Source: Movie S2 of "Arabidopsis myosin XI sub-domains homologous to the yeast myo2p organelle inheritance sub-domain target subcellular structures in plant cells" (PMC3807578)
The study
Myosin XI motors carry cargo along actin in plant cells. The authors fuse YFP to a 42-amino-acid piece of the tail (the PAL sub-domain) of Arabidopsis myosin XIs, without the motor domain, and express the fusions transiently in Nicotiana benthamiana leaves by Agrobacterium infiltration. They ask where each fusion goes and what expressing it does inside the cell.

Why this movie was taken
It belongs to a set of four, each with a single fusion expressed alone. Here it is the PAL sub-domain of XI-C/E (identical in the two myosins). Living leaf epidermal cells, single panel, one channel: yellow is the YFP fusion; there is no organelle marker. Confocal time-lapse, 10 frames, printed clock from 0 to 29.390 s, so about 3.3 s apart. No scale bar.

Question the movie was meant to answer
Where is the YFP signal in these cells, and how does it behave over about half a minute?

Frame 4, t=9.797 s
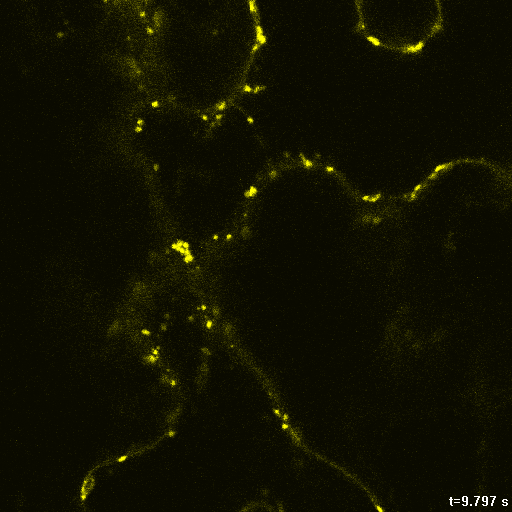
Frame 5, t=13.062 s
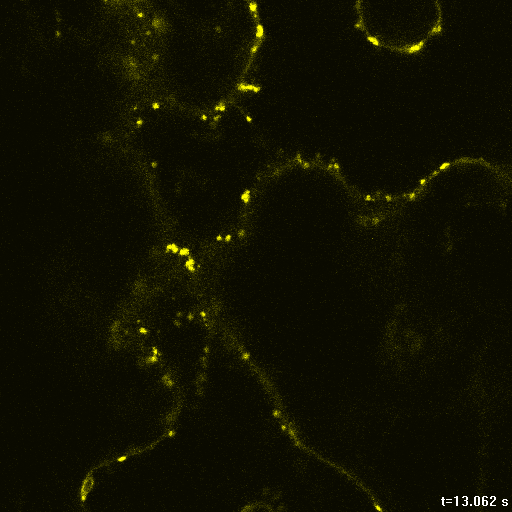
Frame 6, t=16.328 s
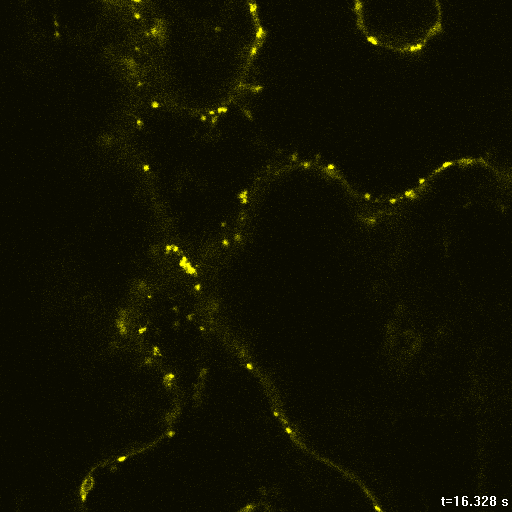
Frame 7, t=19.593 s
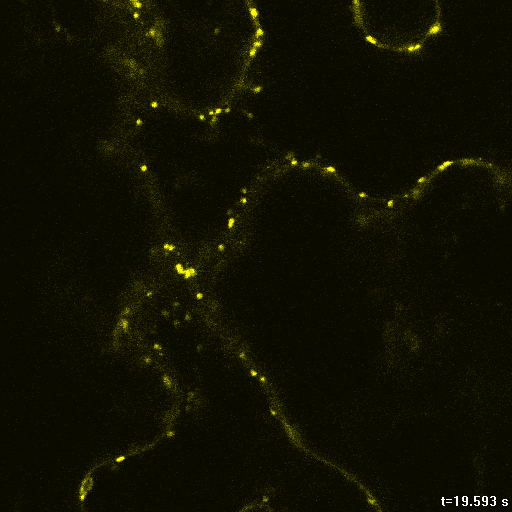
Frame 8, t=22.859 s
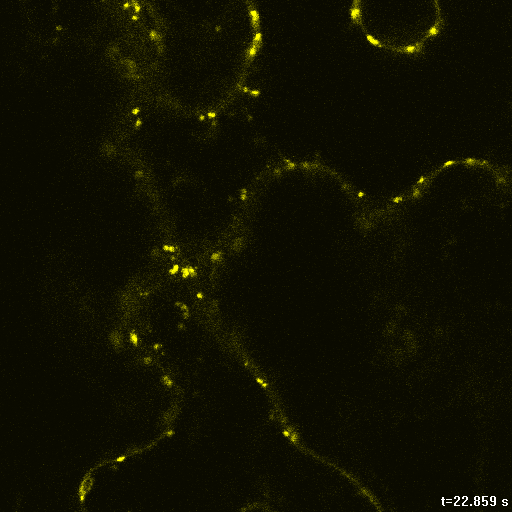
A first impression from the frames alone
Clump members appear to reverse: drawn toward the broad cytoplasm, then back toward a pair that stays put. Frames: the clump loosens (frame 4) and forms a chain (frame 5). Its lower members lie toward the broad cytoplasm in frames 5-7. From frame 8 the left-hand group moves back, in frames 9-10, toward a pair that keeps its place from frame 6 on, while the right-hand group barely moves. Established knowledge: myosin XI motors studied so far move toward actin plus ends, so a reversal on one uniform bundle is not expected from a single motor. Inference: a switch between oppositely oriented filaments, elastic recoil of a tether such as ER, or a local counter-stream could cause it. The notes describe joining and parting but do not treat the return as a reversal around a fixed point. Identity across the splits is uncertain at 3.3 s.

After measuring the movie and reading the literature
Clump fragment swings partly back toward parked pair
In one leaf cell, a few glowing bodies left a clump and then swung part of the way back toward two that had stayed put; this was seen once, clearly over a single 3-second step, and organelles changing direction is already described in plants.

This is one event in one cell. The bodies, which the paper's marker figure suggests are mitochondria, form a tight clump where three arms of cytoplasm meet. The clump loosens, and by frame 5 it is a chain of three parts. Two bodies stay at the top. The rest move down into the thicker cytoplasm through frame 7 and split into left and right groups in frame 8.

The outline given by the reader holds. From frame 6 to 10 the upper pair stays within about 2 px once drift is removed. The left group's distance to it falls from 21.7 to 17.7 to 13.4 px, while the right group stays at 30-31 px. Slow bodies elsewhere step about 1.2 px or less, so drift is not the cause.

The return is firm in only one of its two steps. Between frames 8 and 9 the left group's area and intensity match. In frame 10 its intensity jumps from 11.5k to 16.6k while the right group loses nothing, so about one body joined. If the newcomer is the dim body seen nearby in frame 9, the older two hardly moved in that step. The route also loops sideways.

A test that I had counted in favour came out against. Isolated single bodies turn by more than 120 degrees in 2 of 9, 2 of 7 and 2 of 2 scorable turns in this movie, S1 and S4. Chance linking gives 1.3, 0.6 and 2.4 on average, so the turns are not above chance here or in S4, and borderline in S1. These movies do not show that reversal is common. Nor did I see another clump return in S1, S3 or S4 (0 of 3, by eye).

The cause is untested. I still favour ordinary irregular movement at a junction, at about 65%, mainly because plant mitochondria are known to reverse. In one root hair movie, 11 reversed on straight actin cables, 12 with no visible bundle, and 19 turned on a loop. Leaf epidermal mitochondria alternate runs with wiggling. Recoil of a tether predicts slowing near the anchor; the gap closed by 4.0 and then 4.3 px, which gives it no support, though two steps cannot exclude it.

The source paper reports only rapid motility, with time-lapse panels of other fusions. What is left as new is the arrangement alone, seen once.

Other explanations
1. Arrival or replacement of bodies instead of a return, about 20%. FOR: the frame-10 group gains about one body; dim bodies appear between pair and group in frames 8-9. AGAINST: area and intensity match in frames 8 and 9, favouring the same bodies for that step.
2. Elastic recoil of a tether (such as ER) to the parked pair, about 10%. FOR: ER-Golgi connections are shown by optical tweezers in leaf cells, though the paper lists XI-C/E as mitochondria and not Golgi. AGAINST: the gap to the pair closes by 4.0 then 4.3 px, so it does not slow on approach (raw steps are 5.6 then 3.7 px); the second step is mixed with a newcomer; the motion is sideways first. Two steps cannot decide it.
3. Drift or focus change, below 3%. FOR: drift of about -4 px in x and a slight loss of sharpness. AGAINST: pair, right group and slow bodies do not share the left group's motion.
4. An effect of the fusion itself: not testable, because no unlabelled control could be scored.

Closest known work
Nearest: PMC3953408 (opened at passages). In Arabidopsis root hairs, in one 16 s movie, 19 mitochondria turned around on an actin loop, 11 reversed on straight actin cables and 12 reversed with no obvious bundle. Same: probable organelle, reversal within seconds. Differs: root hair, no fusion, single mitochondria. Left as new: only the arrangement, one clump fragment moving partly back toward a parked pair, n = 1.
PMC13680970 (passages): N. benthamiana leaf epidermis, mitochondria alternate linear runs and wiggling; tests organelle contact and flow as indirect movers.
PMC7935954 (passages): mesophyll mitochondria wiggle with high angle change, independent of actin.
PMC13012880 (passages): counts directional and oscillatory movement of leaf epidermal peroxisomes.
PMC5853478 (passages): ER-Golgi connection in leaf epidermis by optical tweezers; no clump recoil in the passages read.
PMC1802837 (passages): YFP-myosin XI tails on mobile organelles; searched words gave no reversal.

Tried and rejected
Turn statistics as support. Wide-gate linking gave 35% above 120 degrees in the main movie and 47-60% in S1, S3 and S4, but 49-83% of candidates were ambiguous. Isolated bodies gave 2/9, 2/7 and 2/2 (S3 none scorable), not above chance in main and S4 and only at the 95th percentile in S1. One main-movie turn has steps of only 2.4 and 3.4 px and its signal jumps from 2.8k to 7.4k, so identity is doubtful. Withdrawn; my first draft counted these in favour.
Drift as cause (rejected). Repeated or spliced frames in the main movie (none; steady inter-frame difference 5.6-6.1). Right group as donor of the added body (rejected; intensity kept). S7 as control (median step 0 and one turn; tracker failed on this export) and S8 (script stopped). Recoil curve: not fitted, two steps only.

